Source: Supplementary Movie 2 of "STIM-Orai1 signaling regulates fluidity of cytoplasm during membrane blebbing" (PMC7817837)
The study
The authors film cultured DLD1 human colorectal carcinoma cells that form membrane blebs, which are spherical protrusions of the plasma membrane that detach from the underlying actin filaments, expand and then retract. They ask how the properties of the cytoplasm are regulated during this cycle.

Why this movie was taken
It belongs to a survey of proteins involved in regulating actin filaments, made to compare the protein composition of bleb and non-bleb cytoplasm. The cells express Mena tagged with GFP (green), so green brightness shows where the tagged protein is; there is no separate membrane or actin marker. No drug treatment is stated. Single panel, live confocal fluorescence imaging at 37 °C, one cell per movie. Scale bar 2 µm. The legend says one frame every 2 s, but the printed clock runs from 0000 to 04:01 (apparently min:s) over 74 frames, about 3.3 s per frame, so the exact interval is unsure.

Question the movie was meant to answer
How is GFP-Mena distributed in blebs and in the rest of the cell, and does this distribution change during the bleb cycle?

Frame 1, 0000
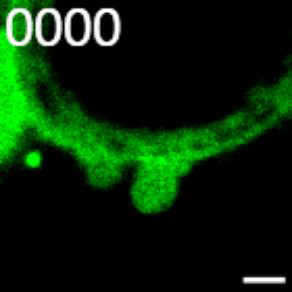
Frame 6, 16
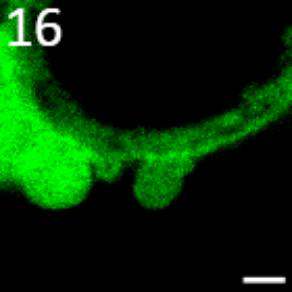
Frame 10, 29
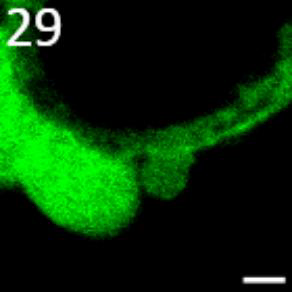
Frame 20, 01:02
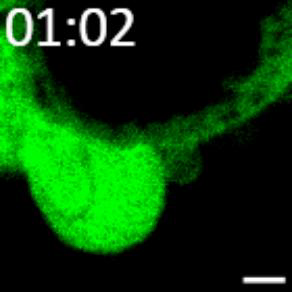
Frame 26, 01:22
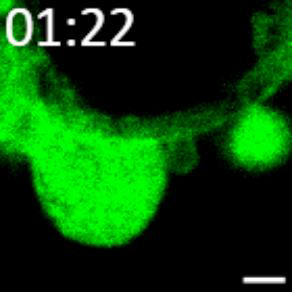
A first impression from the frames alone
Ageing blebs fall below cytoplasmic Mena, in three blebs, before they have collapsed. Seen: the first old bleb dims below its base by 16 s while still round. The large bleb is darker than its neck from about 01:49. The youngest bleb goes from saturated to equal at 02:52, then to below 0.2 of the adjoining cytoplasm by 03:25 while still outlined by a rim. The first case comes before the later large shift of the Mena-poor region, so late focus drift cannot explain all three. Inference: equalisation alone would not overshoot. Mena may be exported against its mean level, excluded by a dense new actin network, lost through a leaky or sealed-off bleb, or masked by a change in fluorescence.

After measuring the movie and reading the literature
Retracting blebs end up darker in Mena
In one filmed cancer cell, all four shrinking membrane bubbles that could be followed became dimmer in the actin-regulating protein Mena than the neighbouring cell body, whereas the authors' five-experiment average only falls back to about equal; whether this is true depletion could not be tested.

What is missing comes first. This movie has no volume marker, no actin marker and no z-stack, and no second GFP-Mena movie exists in the set. The published five-experiment mean goes against the claim: bleb-to-body Mena returns to about 1.05-1.1 and stays there, with free RFP near 1. So what follows describes one cell.

When a bleb here swells it fills with Mena, and when it shrinks the Mena goes. In 4 of 4 blebs that could be followed, the lumen then became darker than all four nearby cytoplasm references. In three this holds in every later frame sampled: the large bleb from about 02:02, the right-edge bleb from about 02:42 and the youngest from about 03:08. Against single references the crossings come earlier, about 01:49 for the large bleb and 02:55-02:58 for the youngest. The first old bleb is below all four references only at 39-59 s and recovers against most at frames 22 and 28; at the claimed 16 s it is below none. The large and youngest blebs still had roughly 70-85% of their length as they crossed, though the base position is approximate.

I thought the published whole-bleb measure might hide the drop by including the bright rim. It does not: with the rim included, the large bleb reaches 0.62, the youngest 0.47 and the first 0.57. The disagreement with the published mean is therefore real for this cell, and Fig. 1g, drawn from the same cell, shows the dark blebs. The cell may be atypical, or tilting through the section.

Sharp edges in the large and youngest blebs, and a small neighbour brightening as the youngest darkens, argue against simple defocus. They do not exclude partial-volume effects. Display black is clipped, so the 0.2 ratio is not a concentration.

Cause is untested. Redistribution is favoured: Mena leaves as calcium falls and rebuilt cortex holds part of the rest. The paper places Mena at the cortex and a later paper has CaMKII-Mena complexes excluded from actin meshwork. Geometry is nearly as likely. In GCaMP movies, 16 of 18 readings in Movie 4 and the single bleb in Movie 3 were above cytoplasm; two readings at one actin-rich bleb were below.

The fall during retraction is known. A reviewer had described low Mena in retracting blebs. Only the drop below the body is not stated in what I read, so interest is low to modest.

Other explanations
1) Geometry and choice of reference, about 35%. For: the nuclear window shrinks and the cytoplasm strip widens through frames 24-57; the five-experiment mean shows no undershoot; A's result is lost at frames 20-24 and 28; C ends in clipped black. Against: 4 of 4 blebs over different times, four references each; B and C edges stay sharp in most frames; a small bleb beside C brightens, 48 to 169 over frames 54-64, as C darkens. Cannot be excluded without z-stacks.
2) General excluded volume (ER, dense actin), about 15%. For: ER enters blebs in Movies 5 and 6 and actin fills late blebs; one actin-rich bleb had low GCaMP, though the disc may include its edge. Against: published free RFP stays near 1.0-1.1 in retraction; the authors report no such effect; 16 of 18 GCaMP readings are not below, but GCaMP is calcium-sensitive.
3) Leak, sealing off or GFP quenching, about 10%. No direct evidence; untested here. For CaMKII, not Mena depletion, anti-GFP staining argued against pH effects.
4) Bleaching or repeated frames: not the cause. References are in the same frame, new blebs saturate late, no consecutive frames are identical.

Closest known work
Nearest: PMC7817837 (source; passages and figures opened). Same protein, cell line and even cell; reports the fall in retraction, averaged to equality. What is left as new is only the drop below the body, visible in its Fig. 1g but not stated in what I read.
PMC13083957 (EMBO J 2026; opened, passages only, figures not visible): CaMKII is needed for GFP-Mena enrichment in expanding blebs and CaMKII-Mena complexes are excluded from actin meshwork; I found no statement of depletion below the body, but its Fig. 6B time course could show it.
PMC4632591 (abstract only, not opened): model of cortex rebuilding in bleb retraction; no Mena in the abstract.

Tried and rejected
My own idea that the Mena-rich rim hides the undershoot in the published whole-bleb ratio: tested and rejected. The 16 s timing for bleb A: rejected. Lasting undershoot in A: rejected after frame 20. C's late ratio as a concentration: rejected because of clipping. Repeated frames: none. Blur: tip edges 4-9 px in most frames, with B exceptions of 13 px at frame 24 and 21 px at frame 34; D's and A's edges were not measured. Midwidth of B from frame 38 is contaminated by C and was not used. Inert same-cell marker: none exists.

